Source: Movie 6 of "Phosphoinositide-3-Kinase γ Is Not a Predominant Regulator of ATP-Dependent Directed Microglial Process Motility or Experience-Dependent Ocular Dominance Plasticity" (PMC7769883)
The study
The authors ask which signals act downstream of P2Y12, a microglial receptor for extracellular nucleotides, in mouse brain. They test one candidate, the lipid kinase PI3Kγ, using drugs and knock-out mice.

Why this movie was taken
It is the drug part of the laser injury experiments in acute slices of mouse visual cortex. Microglia express EGFP (green) from the Cx3cr1 locus (Cx3cr1-EGFP/+). A focused two-photon laser makes a focal injury; the bright round feature near the centre is its autofluorescent core, a sign of tissue damage, not a cell. The caption covers vehicle control (0.1% DMSO), elinogrel (2 µM, blocks P2Y12) and IPI-549 (1 µM, blocks PI3Kγ). Drugs are given 10-15 min before imaging. The file opens on a slice labelled Control at 00:00 and ends on one labelled IPI-549 at 30:00, so conditions seem to be shown one after another; the elinogrel position is not confirmed. Frames are projections of two-photon z-stacks, one per 2 min, over 30 min after injury. Scale bar 20 µm.

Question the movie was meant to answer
What do microglia do after a focal laser injury, and does this differ when P2Y12 or PI3Kγ is inhibited?

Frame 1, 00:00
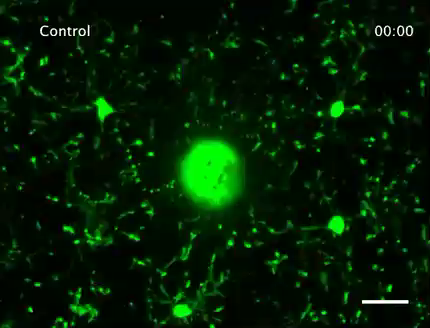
Microglia, the brain's resident immune cells, tile the cortex here as separate EGFP-expressing cells, each with a small soma and fine branched processes that, in healthy tissue, constantly extend and retract to survey their surroundings. When cells rupture, they spill ATP, which is broken down to ADP. Other work shows that ADP acting on the Gi-coupled receptor P2Y12 steers these processes toward damage within minutes, while the somata largely stay put. PI3Kγ is a plausible next step because Gβγ released from Gi can activate it; the PIP3 it makes could help bias actin assembly toward the nucleotide source. Blocking each protein tests whether directed outgrowth needs it.

In this vehicle control the slice has just been injured, and the microglia have not yet visibly responded. Four clear somata lie roughly 50-60 µm from the centre of the autofluorescent core, which is about 25-30 µm wide. Their processes, seen mostly as scattered segments, point in many directions, and few lie against the core. No ring of processes surrounds it. The nucleotide gradient is probably already forming, but EGFP marks only the microglia and cannot show it. This frame is therefore the baseline for judging convergence.

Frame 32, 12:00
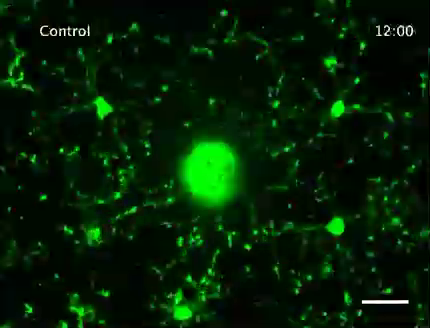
With both P2Y12 and PI3Kγ available, the microglia have begun sending processes toward the injury while their somata stay in place, so this is directed outgrowth rather than cell migration. It is clearest below and to one side of the core. There, short curved segments change little in the first 2 min. By 6-8 min they are thicker, swollen at the tips and turned toward the core, and by 12 min they form a straighter radial track, its leading tip roughly 10 µm closer. Nearer the lowest soma, branches also bunch on the side facing the core.

Probably ADP receptors at the tips sense the gradient and bias actin assembly toward its source; swollen tips are typical of nucleotide-guided outgrowth in other work. The response is still uneven, and no ring has closed around the core. Fine distant segments fade, but compression worsens late, so this is weak evidence for retraction elsewhere.

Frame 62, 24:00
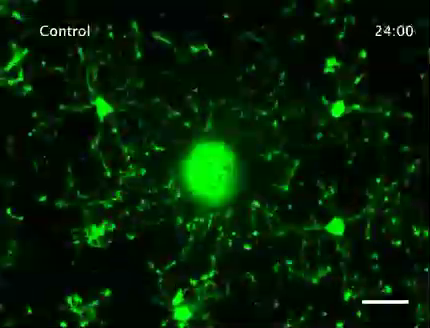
The control microglia now shift their processes toward the injury together, and the response has spread to more sides of the core while the somata still stay put. Between 12 and 24 min, processes roughly double their cover of the 10 µm of tissue around the core, from about 5% to 11%, while their cover 15-35 µm out falls slightly. Existing branches are therefore being moved and extended inward, as expected if P2Y12 biases growth in many processes at once.

Below the core, the thick, beaded segments seen at 12 min give way from about 18 min to finer radial strands, and several tips now lie within about 5-10 µm of its edge. A short process also points at the core from above. The upper-left microglion shows a branch about 25 µm long from roughly 18-20 min, but it runs obliquely past the core, so not all growth is well aimed.

The earlier radial track loses its shaft between 18 and 24 min, while a hooked end persists beside the core. Its material may have flowed forward into that end or been withdrawn; leaving the imaged volume is also possible. Arrival is thus probably a balance of extension and retraction. No closed ring has formed.

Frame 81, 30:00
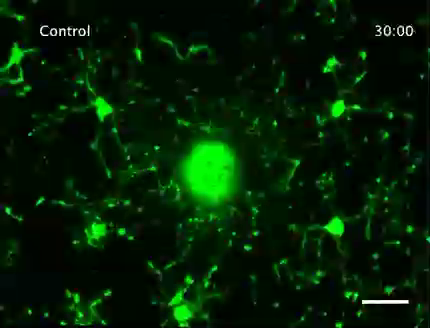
The control microglia finish the 30 min with their processes concentrated near the injury, though not yet in a closed ring. Cover of the 10 µm around the core now reaches about 12%, twice its value at the start, while cover 15-35 µm out has fallen from about 15% to 9%. P2Y12-guided outgrowth has thus moved process material inward, and the shift is still strengthening.

At 26 min, a row of bead-like process ends lies under the core. By 30 min it has drawn into a tighter line of finer spots about 5-8 µm from the edge, while the strands behind them fade. Nearby, an arched process present at 26 min gives way to small loops within a few micrometres of the core. Such turnover suggests that tips keep remodelling after arrival, probably as actin assembly and retraction continue near the nucleotide source.

Above the core, a process now runs along its rim rather than pointing at it. The lower-right microglion's core-facing branch looks shorter, but process ends ahead of it now lie about 8 µm from the core; only the upper-right rim stays sparse. Somata have not migrated. Because distant cells also change between 26 and 28 min, a focal or compression change probably contributes to the last step.

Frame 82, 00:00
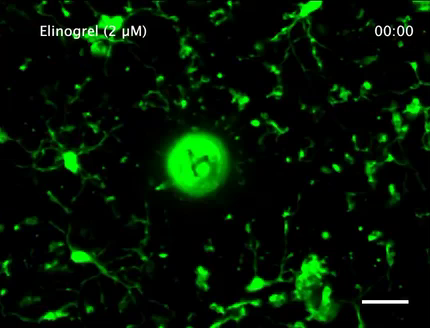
These are different microglia in a new slice, treated with elinogrel and just injured, so differences from the last control frame are not changes over time. Damaged cells should still release ATP here, but elinogrel occupies P2Y12, so ADP should activate little Gi, and little Gβγ should reach PI3Kγ. If this receptor steers outgrowth, processes should keep moving but fail to converge.

After 10-15 min in the drug, several microglia remain branched, so P2Y12 block has not collapsed their arbors. This fits other work in which the potassium channel THIK-1, rather than P2Y12, maintains ramification (PMC5783715). The nearest somata lie about 55-65 µm from the centre of the roughly 25 µm core, much as in the control.

Two thin processes from the microglion below already extend toward the core's level, with tips still some 20 µm or more from its edge. A third, beside the lower-left microglion, comes nearest, to about 13 µm. Their direction predates any visible response. One short stub touches the core. A ruffled mass beside the microglion below may be a reactive cell.

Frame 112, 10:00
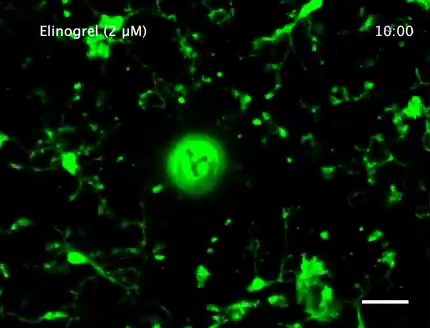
With P2Y12 blocked, these microglia keep remodelling but do not converge on the injury, whereas by 12 min a control process had advanced about 10 µm toward it. Processes cover only about 2% of the 10 µm around the core, no more than at 00:00. Of the two thin processes rising from the lower microglion, the longer loses its faint far end by 6 min and the shorter loses its beaded end, roughly 8 µm, by 10 min, probably by retraction. The stub that touched the core becomes a compact bead by 6 min. It looks separated partly because the core's glow shrinks, but even that early contact is not built upon.

Elinogrel has not frozen the cytoskeleton. The upper-right microglion thickens one arm and lengthens it by about 7 µm, obliquely and still more than 40 µm from the core. Growth without useful aim fits loss of the directional signal from ADP through P2Y12 and Gi, with the remaining movement probably driven by P2Y12-independent actin turnover.

The left microglion's core-facing branches thin, but fine branches fade elsewhere too, so a focal change or compression could contribute. Somata do not approach; two drift about 0.5-1.5 µm outward. One slice cannot exclude a delayed response.

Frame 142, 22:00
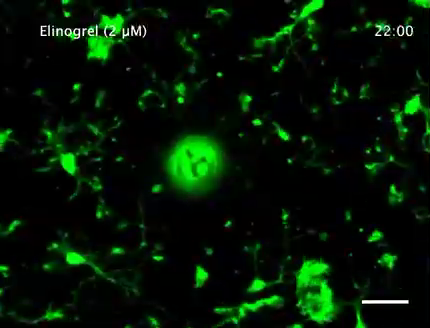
With P2Y12 still blocked, the microglia have not converged on the injury even at 22 min, which makes a simply delayed response less likely. The control already had tips within about 5-10 µm of the core by 24 min; here the longer process from the lower microglion ends in a bead still about 35 µm from its edge. Its neighbour keeps a short forked end. Their shafts dim around 14 min, but fine detail softens across the field then, so this is not firm evidence of retraction.

The cells remain active. Below that microglion, separate segments join by 14 min into one thick, beaded process running sideways to the injury, and the ruffled mass keeps reshaping its edge. Actin-driven remodelling therefore probably continues without the ADP-P2Y12 signal that would aim it.

The left microglion again shows clear core-facing branches, so the thinning noted at 10 min was not lasting withdrawal. These branches have not reached the core, and the somata stay put.

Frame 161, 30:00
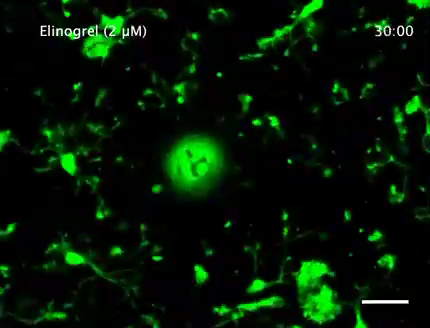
The P2Y12-blocked microglia end the 30 min without gathering processes at the injury, so the failure to converge lasts as long as the control response did. Processes still cover only about 2% of the 10 µm around the core, against about 12% at this time in the control. The longer process from the lower microglion still ends about 35 µm from the core's edge. Its terminal bead becomes two beads by 24-26 min, as its contents redistribute without the tip advancing. The small bead beside the core also stays put, several micrometres from its edge.

Local turnover continues. The thin process that began nearest the core, beside the lower-left microglion, loses roughly 10 µm of its core-facing end, probably by retraction, though it was faint enough to have left the imaged volume. A rod-like segment on the opposite side bunches into a compact clump without approaching the injury, and the ruffled mass becomes more clearly two-lobed.

Actin is therefore probably still being remodelled, but without a directional bias from P2Y12. This supports a need for the receptor; it does not yet show whether PI3Kγ carries its signal.

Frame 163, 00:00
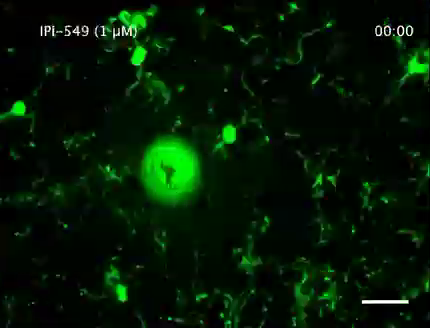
These are new microglia in a third slice, treated with IPI-549 and just injured, so this frame is a separate baseline. The drug acts one step further in than elinogrel: ADP should still bind P2Y12 and release Gβγ from Gi, but PI3Kγ should make little PIP3 in response. If directed outgrowth depends on that step, these processes should fail to converge, as under elinogrel. If Gi can steer actin by other routes, they should still converge, perhaps more slowly.

After 10-15 min in the drug, the microglia keep thin branches, so PI3Kγ inhibition has not stripped their arbors. No ring surrounds the core, but one soma already sits only about 30 µm from its centre, with a short process facing it, and a small fragment lies within about 10 µm of its upper edge. Later nearness there will not by itself show attraction; advancing tips will.

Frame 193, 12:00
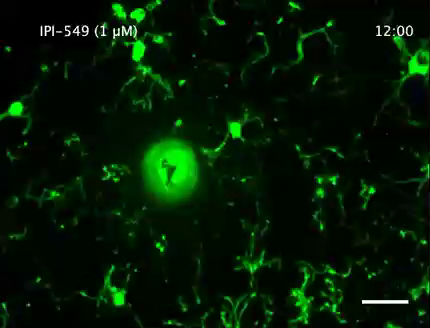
With PI3Kγ inhibited, at least one microglion still sends a process toward the injury. The nearest cell's core-facing process roughly doubles in length, from about 6 to 13 µm. It becomes a clear, straight shaft by 4-6 min, and its tip advances to about 4 µm from the core's edge by 8 min, then spreads into a small fork rather than continuing forward. This fits P2Y12-Gi signalling reaching actin by a route needing little PI3Kγ-made PIP3, but incomplete inhibition or P2Y12-independent cues could also explain it.

The response is not yet general. The fragment above the core rounds into a bead without advancing, while the upper microglion's branches and the cluster left of the core remodel with no clear gain. One cell that began unusually close is thus weak evidence of full convergence.

Several somata shift about 1-3 µm away from the core, in different directions; swelling of damaged tissue probably displaces them passively. The process therefore lengthened against this drift, not by its soma moving inward.

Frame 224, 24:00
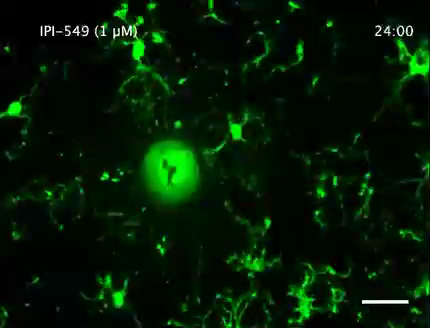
With PI3Kγ inhibited, more microglia now direct growth toward the injury, so the response no longer rests on the one cell that began close. The upper microglion, which had made no clear gain by 12 min, lengthens its core-facing branches by about 6 µm; by 20 min a fine tip lies within roughly 10 µm of the core. The microglion below and to one side forms a forked process. One tip swells by 18-20 min, while the other arm appears to gain about 10 µm toward the core by 24 min. Somata stay put.

This resembles the control's partial convergence more than the elinogrel slice, and suggests that P2Y12-Gi signalling can steer actin with little PI3Kγ activity. Incomplete inhibition remains possible, as the movie shows no PIP3 readout.

Not every process gains: the nearest cell's fork stalls, and the bead above the core stays in place. A distant upper branch loses a long shaft between 20 and 22 min, but fine detail shifts across the field then, so a focal change may contribute to this and to the late arm's apparent gain.

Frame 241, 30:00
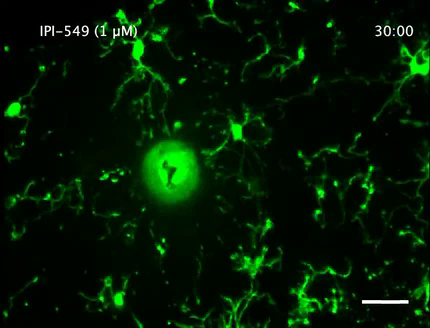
With PI3Kγ inhibited, the microglia end with partial, uneven convergence, closer to the control than to the elinogrel slice. The upper microglion now sends a thin, continuous process to within about 3 µm of the core's edge, at most a few micrometres beyond its faint end at 24 min, and several of its other tips lie about 5 µm away. The nearest cell's fork holds its place. Between the equally sharp images at 00:00 and 30:00, cover of the 10 µm around the core rises from about 6% to 10%, less than the control's rise to 12%; elinogrel shows none. The gain is mainly above the core, while the cells below do not reach it, and somata do not migrate. P2Y12 can therefore probably guide actin without much PI3Kγ activity, perhaps through other Gi or Gβγ effectors, although one slice per drug and no measure of PIP3 leave incomplete inhibition open.

Local remodelling continues: the ruffled cell below separates into distinct stubby arms by 26 min. Fine branches sharpen at the end of the 28 min time point as compression eases, so the moment they grew is unknown. The same clearing reveals only a short arm and separate fragments on the forked process, making its 10 µm gain noted at 24 min doubtful; thin distant shafts also reappear, so the earlier loss was probably not retraction.

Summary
Microglia detect injury through their processes. Damaged cells probably release ATP; its product ADP activates P2Y12, whose Gi signal biases actin assembly toward the source while somata stay put. The movie shows the processes, not the nucleotides, Gi, PIP3 or actin.

In control, processes turned toward the core by 6-8 min, and one tip had gained roughly 10 µm by 12 min. The response then became collective: cover of the 10 µm around the core rose from about 5% at 12 min to 11% at 24 min and 12% at 30 min, while cover 15-35 µm out fell from about 15% to 9%. No closed ring formed.

With P2Y12 blocked by elinogrel, cells kept remodelling but did not converge. Cover around the core stayed at 2-3%, the longer process from the lower microglion still ended about 35 µm away at 22 and 30 min, and the process that began nearest the core shortened.

With PI3Kγ inhibited by IPI-549, the nearest microglion's process grew from about 6 to 13 µm by 12 min, then held as a fork. The upper microglion's process approached within roughly 10 µm by 20 min and 3 µm by 30 min. Cover around the core rose from about 6% to 10%.

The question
The movie answers this partly. Control microglia shift processes toward the injury without migrating (control 00:00 against 12:00-30:00). Under elinogrel, convergence fails while motility persists (10:00-30:00), which supports a need for P2Y12. Under IPI-549, at least two microglia advance processes toward the core (00:00 against 12:00, 20:00 and 30:00), so PI3Kγ activity seems largely dispensable for directed outgrowth. A slower or weaker response cannot be excluded: the gain is smaller and more local than in control, there is one slice per condition, starting distances differ, and compression hides fine branches through most of the IPI-549 sequence. Drug efficacy is unmeasured, and the knock-outs are not shown here.

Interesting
1. Four somata in the IPI-549 slice shift about 2-3.5 µm outward between 00:00 and 30:00, and three in the elinogrel slice shift about 0.5-2.5 µm; control somata move 1 µm or less. Because this occurs with and without convergence, it is not a sign of attraction. Local swelling may push tissue outward, so tip-to-core distance would underestimate growth. Confidence in the shift is moderate, in its cause low. Track labelled astrocytes or vessels across many slices.

2. Some tips hold just short of the core: the IPI-549 fork stays about 4 µm away for some 20 min, and control process ends line up about 5-8 µm away at 30 min, though control cover was still rising. Receptors may saturate or desensitise where ADP is high, or debris may block entry. Confidence is low, because core glare could hide fine tips. Image with a red microglial reporter and an ATP sensor, and vary laser dose.

3. Elinogrel-treated processes grow obliquely or sideways and reshape without converging, so motility and steering may be separable, as reported for surveillance and directed motility in other work (PMC5783715). Confidence is moderate. Track tip speed and direction separately, with and without injury, in P2Y12 knock-outs and during THIK-1 block.

